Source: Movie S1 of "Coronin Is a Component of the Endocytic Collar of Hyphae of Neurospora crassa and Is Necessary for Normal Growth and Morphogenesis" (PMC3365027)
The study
The authors tag coronin (CRN-1) with fluorescent proteins to find where it sits in living hyphae, compare it with actin and other actin-binding proteins, and examine a strain lacking the coronin gene for hyphal growth, shape and endocytosis.

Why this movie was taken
It is part of the basic description of coronin in normal hyphae; the gene-deletion mutant is not shown here. The hyphae express coronin fused to sGFP (green) from the ccg-1 promoter. They are stained with FM4-64 (red), a dye that labels the plasma membrane and organelle membranes and that the authors also use to reveal the Spitzenkörper, a cluster of vesicles at the hyphal tip. One panel shows the merged colours by laser scanning confocal microscopy (100x objective), with several hyphae in the field. There are 26 frames; no clock or scale bar is visible, and the frame interval for this movie is not stated.

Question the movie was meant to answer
Where is coronin in a growing hypha, and how does its distribution behave over time as the hypha elongates?

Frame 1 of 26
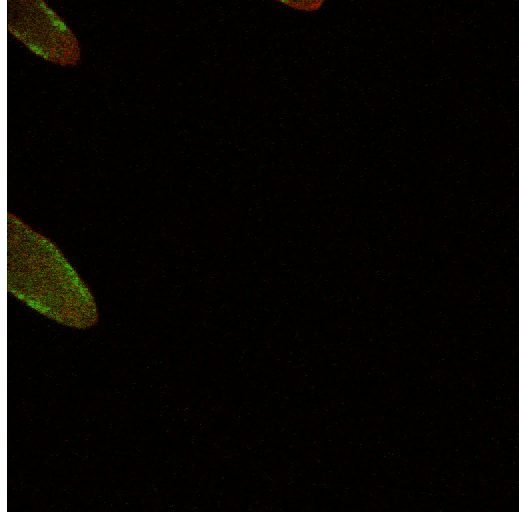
Each hypha is a tube that extends only at its tip: vesicles carrying membrane and wall-building enzymes gather in the Spitzenkörper and fuse at the apical dome, while turgor stretches the new surface. In other filamentous fungi, a collar of actin patches just behind the apex is thought to take up excess membrane and polarity proteins by endocytosis, so they can be reused at the tip. Coronin binds actin and, in yeast, sits on such patches and influences Arp2/3-driven branching. The movie asks whether coronin occupies this collar and holds its distance from the tip as the hypha elongates.

Coronin is already polarized in the first frame. In the two well-visible hyphae, CRN-1-sGFP concentrates in patchy bands along both flanks, just inside the FM4-64-stained membrane, and thins out at the extreme apex. Bands on both sides of an optical section fit a ring around the cortex. A weaker, diffuse CRN-1 signal fills the cytoplasm, probably an unbound pool enlarged by the ccg-1 promoter. FM4-64 is also inside the cells, with a faint apical accumulation that may be the Spitzenkörper, though it is too indistinct to be sure. The tapered tips suggest active growth, but one frame cannot show it.

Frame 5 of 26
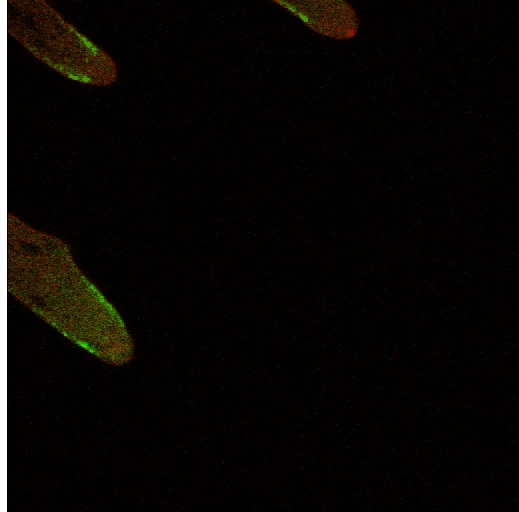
The three hyphae are elongating, and each keeps its CRN-1 collar just behind the advancing apex. Cortex that carried CRN-1 at the start has largely lost it, while bands now line newer flank membrane nearer the tip, leaving the dome itself poor in CRN-1. The simplest explanation is turnover: patches probably assemble at the front of the zone and disassemble at its rear, though forward movement of patches is possible because single ones cannot be followed here.

In the hypha entering at the top, FM4-64 now forms a compact apical spot, probably the Spitzenkörper, without matching CRN-1 enrichment. That fits secretion at the apex and, as a guess, endocytosis at the collar behind it.

The largest hypha's shoulder has become a rounded bulge as its tip grew on. This local wall expansion could be an early lateral branch or just an irregularity; no strong CRN-1 band marks it yet.

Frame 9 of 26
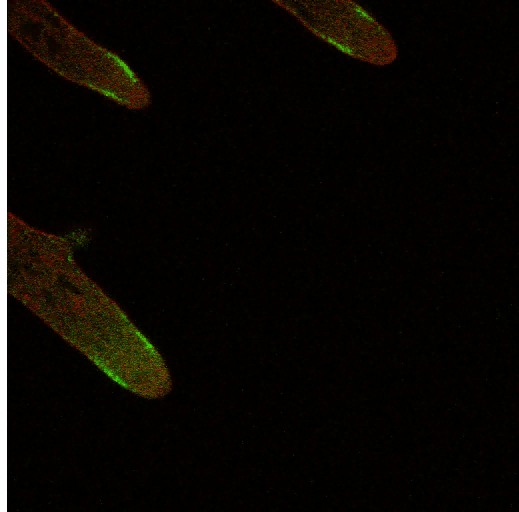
The largest hypha is starting a lateral branch, which settles the earlier doubt about its bulge. CRN-1 first gathers at the bulge cortex; a small outgrowth then emerges there, carrying grainy CRN-1, with another patch left at its neck. The swelling was visible before this strong recruitment, so CRN-1 probably joins as a new growth site organizes rather than choosing it. Its FM4-64 outline is faint, probably because the branch rises out of the focal plane, so a collar cannot yet be resolved.

Meanwhile all three hyphae elongate steadily, and their CRN-1 collars keep pace, leaving a CRN-1-poor dome ahead. Patches within each band change from frame to frame while the older flanks lose signal, supporting continual turnover. In the hypha entering at the top, both flanks now carry CRN-1, fitting a ring. Its apical FM4-64 spot comes and goes, so the Spitzenkörper may be moving through focus rather than dispersing.

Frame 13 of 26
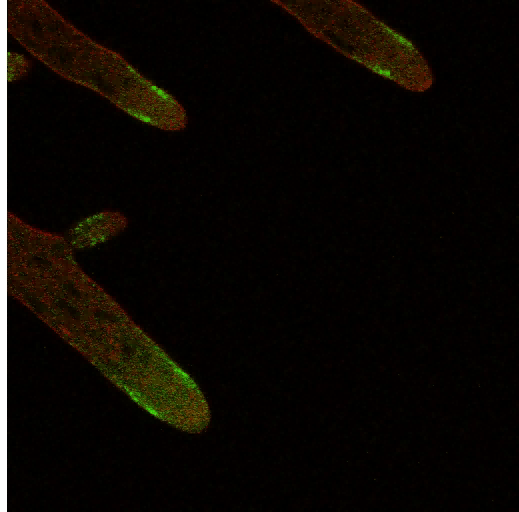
The new branch has set up its own polarized tip. At first CRN-1 speckles filled most of the visible bud; as it lengthened, the apex became FM4-64-rich and CRN-1-poor, and patches came to line both flanks behind it, while the patch at the neck faded. CRN-1 therefore probably starts over a broad young cortex and is sorted into a collar once secretion focuses at the apex. Some of this sequence could instead reflect the branch rising into focus. Its patches stand out as separate dots, probably because the section grazes its cortex, and fit endocytic actin patches, although actin is not labelled here.

The parent hypha keeps extending steadily while the branch grows, and the established collars still follow their tips at a roughly constant distance. A fourth tip entering beside the upper hypha also has CRN-1 behind a CRN-1-poor apex. In the hypha entering at the top, the FM4-64 spot brightens at the extreme apex, then weakens without a visible pause in growth.

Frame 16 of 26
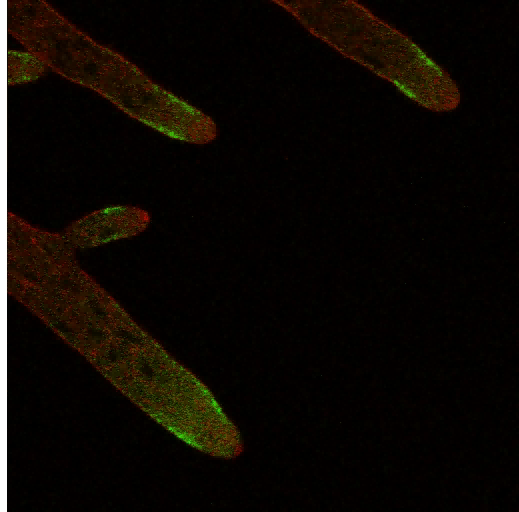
The branch now has a collar like those of the mature hyphae. Its scattered CRN-1 dots have resolved into a band on each flank, the base has lost most of its CRN-1, and FM4-64 brightens at the CRN-1-poor apex, probably as a Spitzenkörper. This supports the sorting proposed earlier, although an optical section nearer the branch's midplane would also turn surface dots into edge bands. The branch still extends more slowly than its parent.

The parent's blunt dome narrows into a tapered tip that advances beyond CRN-1-lined shoulders, and by the end FM4-64 forms a small spot at one side of its apex. A guess is that secretion has become more tightly focused, with the collar marking where the tip broadens into the tube. CRN-1 bands re-form along newer flank membrane as growth continues, again fitting turnover. The fourth tip now shows CRN-1 along both flanks as it reaches the upper hypha's edge; whether they touch or cross at different depths is unclear.

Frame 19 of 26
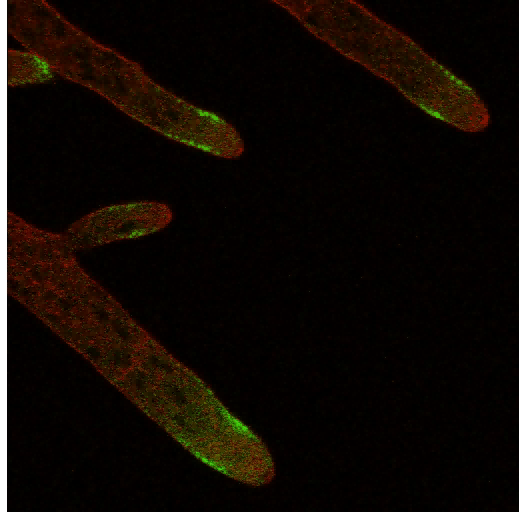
The fourth tip slows sharply at the edge of the upper hypha, to about a third of its earlier advance, and its CRN-1 loses the usual collar arrangement. Patches that lined its flanks now fill its front, where a CRN-1-poor dome would be expected, and the CRN-1 signal there nearly doubles, so patches are probably recruited as well as rearranged. If contact is hindering extension, weaker apical secretion may let endocytic patches spread into the apex, so the exclusion zone would depend on active growth. In another hypha filmed for the same study, with no neighbour in view, CRN-1 also fills the apex while the FM4-64 spot is gone and growth slows, so contact is not required. Alternatively, the tip is passing above or below its neighbour and the section now cuts its collar instead of its apex.

A second event begins on the upper hypha: one flank swells outward well behind the collar, on cortex that has lost CRN-1. CRN-1 is not enriched there, as in the parent's bulge before its branch emerged.

The other tips keep elongating with their collars. The parent's narrow tip rounds back into a blunt dome without a visible pause, and its FM4-64 spot disappears, so the tighter focusing of secretion suggested earlier was at most temporary. The branch still extends at about half the parent's rate, and its collar moves forward even as its apical FM4-64 spot fades.

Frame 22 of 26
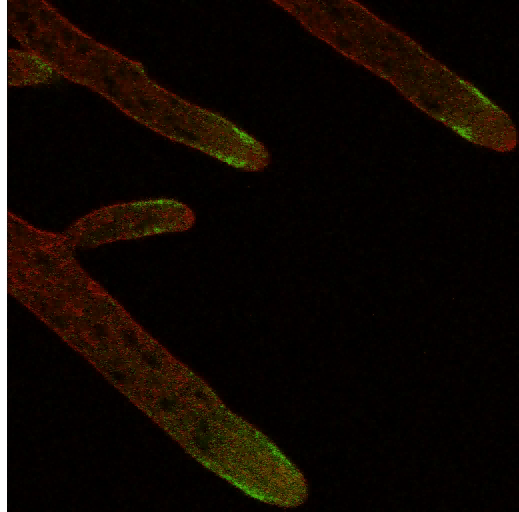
The fourth tip creeps forward until about frame 21, its free side filling out, and then its outline stops advancing. Its CRN-1 forms an arc around the apex, then scatters, and the signal falls by about half. If contact has stopped it, the patches probably spread over the dome and then disassemble without ongoing secretion to organize them. However, a faint blurred signal now extends beyond its sharp front into the gap beside the neighbour, which suggests that part of the tip lies at another depth, so movement out of focus could also explain the fading.

The upper hypha's flank swelling has become a distinct rounded bulge, and weak CRN-1 speckles now appear at its cortex. Swelling before CRN-1 repeats the order seen in the parent's bulge, so this is probably an incipient branch site, although recruitment is much weaker here.

The other tips keep extending, so their collars still re-form behind advancing apices. FM4-64 brightens at the apices of the branch and of the hypha entering at the top, then dims in both without a halt. The parent remains the fastest. Its CRN-1 bands end this interval nearer the apex than before, leaving a shorter CRN-1-poor dome, so the collar's spacing is approximate rather than fixed.

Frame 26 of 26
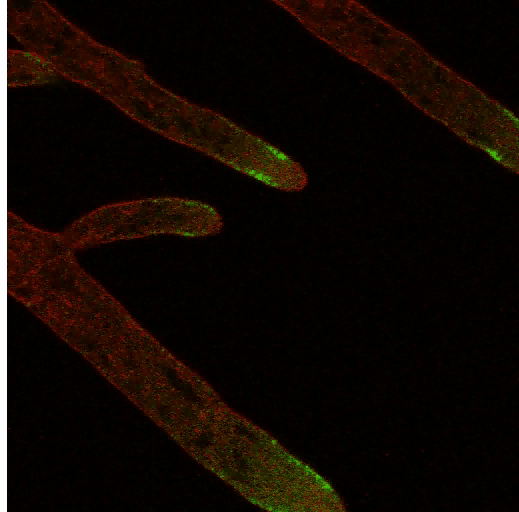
The growing tips are still carrying their CRN-1 collars forward, and over the whole movie this fits patches assembling on newly made subapical cortex and disassembling behind it. The upper hypha extends fastest of the tips still fully in view, and its two bands move with it at about the same distance from the apex. FM4-64 brightens at its apex in the last two frames without a clear change in growth. Farther back, its flank bulge stops expanding and loses its weak CRN-1 speckles; no branch emerges before the movie ends, so the site has stalled or needs longer.

The branch keeps elongating and curves. Its compact FM4-64 spot is gone, and CRN-1 on its outer flank ends up closer to the apex, while the inner flank keeps a small, compact patch farther back. A guess is that the collar tilts with the changing growth axis; weaker apical focusing of secretion could also let patches move forward on that side, and a tilted section would look the same. Collar spacing therefore varies between tips.

The fourth tip keeps faint, shifting CRN-1 patches, so the disassembly suggested earlier is incomplete. Its outline does not advance, and its front still blurs into the neighbour's edge, leaving contact or passage at another depth unresolved. The parent and the hypha entering at the top are growing out of view, collars intact.

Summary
*Neurospora* hyphae extend by secretion at the apex, driven by turgor; subapical actin patches are thought to retrieve surplus membrane by endocytosis, and coronin is among the proteins of this collar (PMC12387980). No frame interval is given, so times are frame numbers. From frame 1, CRN-1-sGFP lines both flanks behind a CRN-1-poor dome, over a weaker cytoplasmic pool. Three hyphae elongate steadily for as long as their tips stay in view; each collar follows its tip while older cortex loses CRN-1. This probably reflects patch assembly ahead and disassembly behind.

The parent's flank bulges by frame 5, and a CRN-1-speckled bud emerges there by frame 9. By frame 16 the branch has flank bands and an FM4-64-rich apex; it then lengthens and curves, at about half its parent's rate. The upper hypha's flank also bulges from about frame 17 and gains weak CRN-1 speckles by frame 22, but no branch emerges. A fourth tip, with flank CRN-1 at frame 16, slows sharply at a neighbour by frame 19 and stops advancing by frame 22. CRN-1 fills its front, then weakens but persists faintly. FM4-64 spots, probably the Spitzenkörper, come and go.

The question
The movie answers the question clearly for location and overall behaviour. CRN-1 occupies a cortical, subapical zone, probably a ring, and in steadily growing tips leaves the dome and mature flanks poor in signal (frames 1, 9, 16 and 26). The zone advances with the growing tip at an approximately constant distance, although spacing varies between tips and over time (frames 22 and 26). It also forms anew in a branch (frames 9 to 16), and it is lost in the slowed fourth tip (frame 19).

The mechanism is only partly answered. Individual patches cannot be followed, so turnover is inferred, and without a time or length scale there are no absolute rates. Actin and endocytosis are not labelled, so neither patch identity nor function is shown.

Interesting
1. The branch bulges before strong CRN-1 recruitment, and scattered CRN-1 later resolves into flank bands (frames 5 to 16). The upper hypha's bulge also precedes its CRN-1 speckles (frames 17 to 22). Coronin may help organize a new tip rather than select its site. In other *N. crassa* branches, patches marked by fimbrin change from an apical cap to a collar, and elongation rises about fivefold (PMC12387980); no such speeding is seen here. Confidence is moderate, because the bud may have risen into focus, which also distorts its early length. Test with z-stacks of CRN-1, actin and a polarity marker such as active Cdc42, and by timing branch emergence without coronin.

2. The slowed fourth tip loses its CRN-1-poor dome (frame 19). Exclusion may need ongoing apical secretion: in another hypha filmed for the same study, CRN-1 fills the apex while the FM4-64 spot is gone and growth slows, with no neighbour in view. Confidence is low to moderate, because blurred signal beyond the fourth tip suggests it may be crossing at another depth. Test by stopping tips against microfabricated barriers while imaging secretory vesicles and CRN-1 in three dimensions.

3. The parent's tip narrows ahead of CRN-1-lined shoulders (frame 16), then rounds up, and a slight shoulder remains on flank that has lost CRN-1 (frame 26). The wall may stiffen around the collar, preserving past tip shape, although the lateral bulges show that flank wall well behind the collar can yield again. Confidence is low to moderate. Test by tracking surface-bound beads alongside CRN-1 to map where wall expansion ends.

